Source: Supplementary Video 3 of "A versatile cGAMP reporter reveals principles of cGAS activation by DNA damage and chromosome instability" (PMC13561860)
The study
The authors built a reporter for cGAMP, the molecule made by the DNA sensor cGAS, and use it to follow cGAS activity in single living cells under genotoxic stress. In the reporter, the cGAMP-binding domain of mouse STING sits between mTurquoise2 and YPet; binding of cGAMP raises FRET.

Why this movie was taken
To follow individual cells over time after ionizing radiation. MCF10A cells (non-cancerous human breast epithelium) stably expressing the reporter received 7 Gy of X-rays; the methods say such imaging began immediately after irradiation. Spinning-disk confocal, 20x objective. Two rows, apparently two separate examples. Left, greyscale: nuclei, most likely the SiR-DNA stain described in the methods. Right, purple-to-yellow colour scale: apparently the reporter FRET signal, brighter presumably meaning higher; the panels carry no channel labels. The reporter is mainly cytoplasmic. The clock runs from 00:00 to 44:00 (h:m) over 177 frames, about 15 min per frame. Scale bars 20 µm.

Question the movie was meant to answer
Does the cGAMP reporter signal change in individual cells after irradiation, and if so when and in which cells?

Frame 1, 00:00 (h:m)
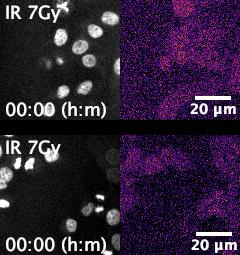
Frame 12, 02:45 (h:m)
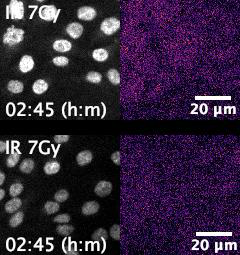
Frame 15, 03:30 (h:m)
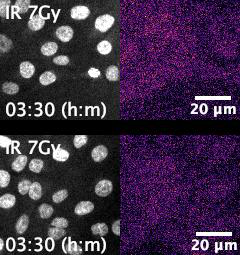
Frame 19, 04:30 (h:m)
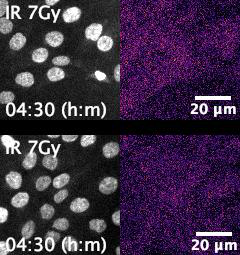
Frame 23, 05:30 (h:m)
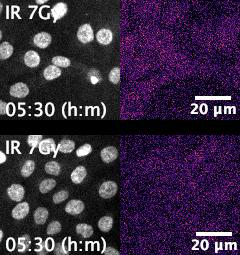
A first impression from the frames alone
Delayed cGAMP-reporter rise in interphase daughters of a mitosis caught at irradiation, with no resolved micronucleus and no second mitosis. Seen: both responders come from sister sets separating at 00:00 (lineage from the frame-by-frame notes). They stay dark for about 12 h and 27-28 h, then brighten as interphase cells with one intact-looking nucleus. Known: cGAS is held inactive on nuclear chromatin, and micronuclei or a new mitosis are the usual proposed sources of accessible DNA. Inference: damage carried through one mitosis may stay latent for many hours until a separate event exposes DNA or relieves cGAS inhibition. The delay and the missing micronucleus are the unexplained part.

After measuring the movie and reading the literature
Late cGAMP signal after a mitosis at irradiation
In 2 of 2 selected cells that were finishing division when filming began after X-rays, a cGAMP reporter switched on about 12 and 28 hours later with no further division seen, a delayed and scattered response the source paper already describes; what triggered it cannot be told from this movie.

Whether being caught in mitosis at irradiation matters cannot be told from this movie. The decisive tests, comparing all cells by cell-cycle stage and filming unirradiated or cGAS-deficient cells, could not be run, and the micronucleus search proved too insensitive.

After irradiation a damaged cell may make cGAMP, the messenger of the DNA sensor cGAS; micronuclei or bridges from a faulty mitosis are the usual suspected trigger. The first reader noticed that both bright cells descend from mitoses under way at the first frame, stay dark for many hours, then light up without dividing again.

For 2 of 2 cells, both selected as responders, the pixels bear this out. Each traces back to one of two separating DNA masses at 00:00. The reporter rises durably at 12.75 h in one and 29.5 h in the other, reaching half-maximum at 15.25 h and 37.5 h, while background falls. No later mitosis was seen, though segmentation had gaps.

The missing micronucleus is not established. Spots planted at 10-20% of nuclear brightness were almost never recovered.

The first reader overlooked a dead neighbour in 1 of 2 cells. It condenses at 03:15-03:30 and lies about 12 um from the responder nucleus an hour before onset. Signal at its position then far exceeds other positions at the same distance, 65.6 against 9.9 units at frame 67. Three measurements speak against a causal reading: the body was as close at 06:30 without any signal, the reading at frame 75 reverses (4.9 against 11.8), and at 25-27.5 h the bright lobe lies beside the body. The other responder has no obvious equivalent. Uptake is untested.

The source paper already covers the main finding. It cites this movie for temporal heterogeneity, reports a rare cGAS-dependent response and back-traces 64 responders after 15 Gy, finding that neither cGAS-positive micronuclei nor bridges account for activation by radiation. Its figures were unavailable, so I read only their legends. An independent study also finds STING activation after irradiation independent of micronuclei. What remains new is a remark about two selected cells.

Latent damage is possible but indistinguishable from slow cGAMP build-up, and other cells in the crops were mitotic at the same time. No other movie shows irradiation. I rate this a real observation already covered by the paper, with a small chance that a dead neighbour mattered in one cell.

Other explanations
(1) Latent damage carried through one mitosis, then a separate exposing event (first reader): compatible with 2 of 2, but not separable from slow cGAMP synthesis below detection; the paper says the reporter may capture production cumulatively. About 10% as a specific mechanism.
(2) Contact with or uptake of a dead neighbour, 1 of 2 cells. For: body alongside before onset, reporter footprint over it at frames 51-71. Against: equally close at 06:30 without signal, low reading at frame 75, lobe beside rather than around the body at 25-27.5 h, no depth information, no obvious body in the second cell. About 8% causal in the top cell.
(3) Unresolved micronucleus or bridge: not excluded by these pixels; the paper finds these do not predict activation by IR. About 15% for these cells.
(4) cGAMP import from a neighbour: against, by eye these are the first and brightest cells in their crops; a source outside the crop or plane is possible. About 8%.
(5) Reporter level, cell shape or display artefact: the panel is unlabelled and may not be a ratio, and rounding or thickness could add signal. Against: background falls (38 to 21 and 28 to 20 units) while the responders rise. About 7%.
(6) S/G2-linked exposure: relative DNA stain is higher before onset than at birth in both cells, but noisy and not monotonic; not tested.
These are not mutually exclusive.

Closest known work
Nearest: PMC13561860 (source; opened): same movie; delayed, rare, cGAS-dependent, micronucleus-independent response, with lineage back-tracing. Left as new: only the remark that 2 of 2 displayed responders descend from a mitosis at the first frame, and that 1 of 2 has a dead neighbour alongside; neither is shown to matter.
Nearest independent: PMC10837050 (opened, passages read): after 1 Gy gamma rays, single-cell lineages show STING activation independent of micronucleus formation. Same: IR response without micronucleus, followed through cell cycles. Differs: STING accumulation rather than cGAMP, other cell line.
PMC9978895 (opened, passages read): review of cGAS-STING transmission by phagocytosed tumour DNA and of cGAMP via gap junctions; relevant to the corpse and import rivals.
Not opened, search excerpts only: PMC11962129 (live STING-IRF3 biosensor), PMC6796833 and PMC11390485 (corpse clearance by non-professional phagocytes), PMC5505699 (mitosis-driven entosis). Harding 2017 seen only as a cited reference.

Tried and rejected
An unconstrained backward nuclear tracker lost the top cell at frames 23-24 and the bottom cell at frames 4-5; replaced by the crop centring and hand-matched early positions. The first corpse tracker jumped to the responder nucleus after about frame 82; a constrained version also failed late and was used only before that. Following the bottom cell's sister was abandoned because neighbouring dim nuclei cannot be told apart; the top sister leaves the crop at about 3-4 h by eye. The claim that micronuclei are absent was rejected after the planted-spot test. Enrichment of mitotic cells among responders was not testable: two selected cells, no denominator. Engulfment was not accepted: overlap in projection only, with contrary frames.

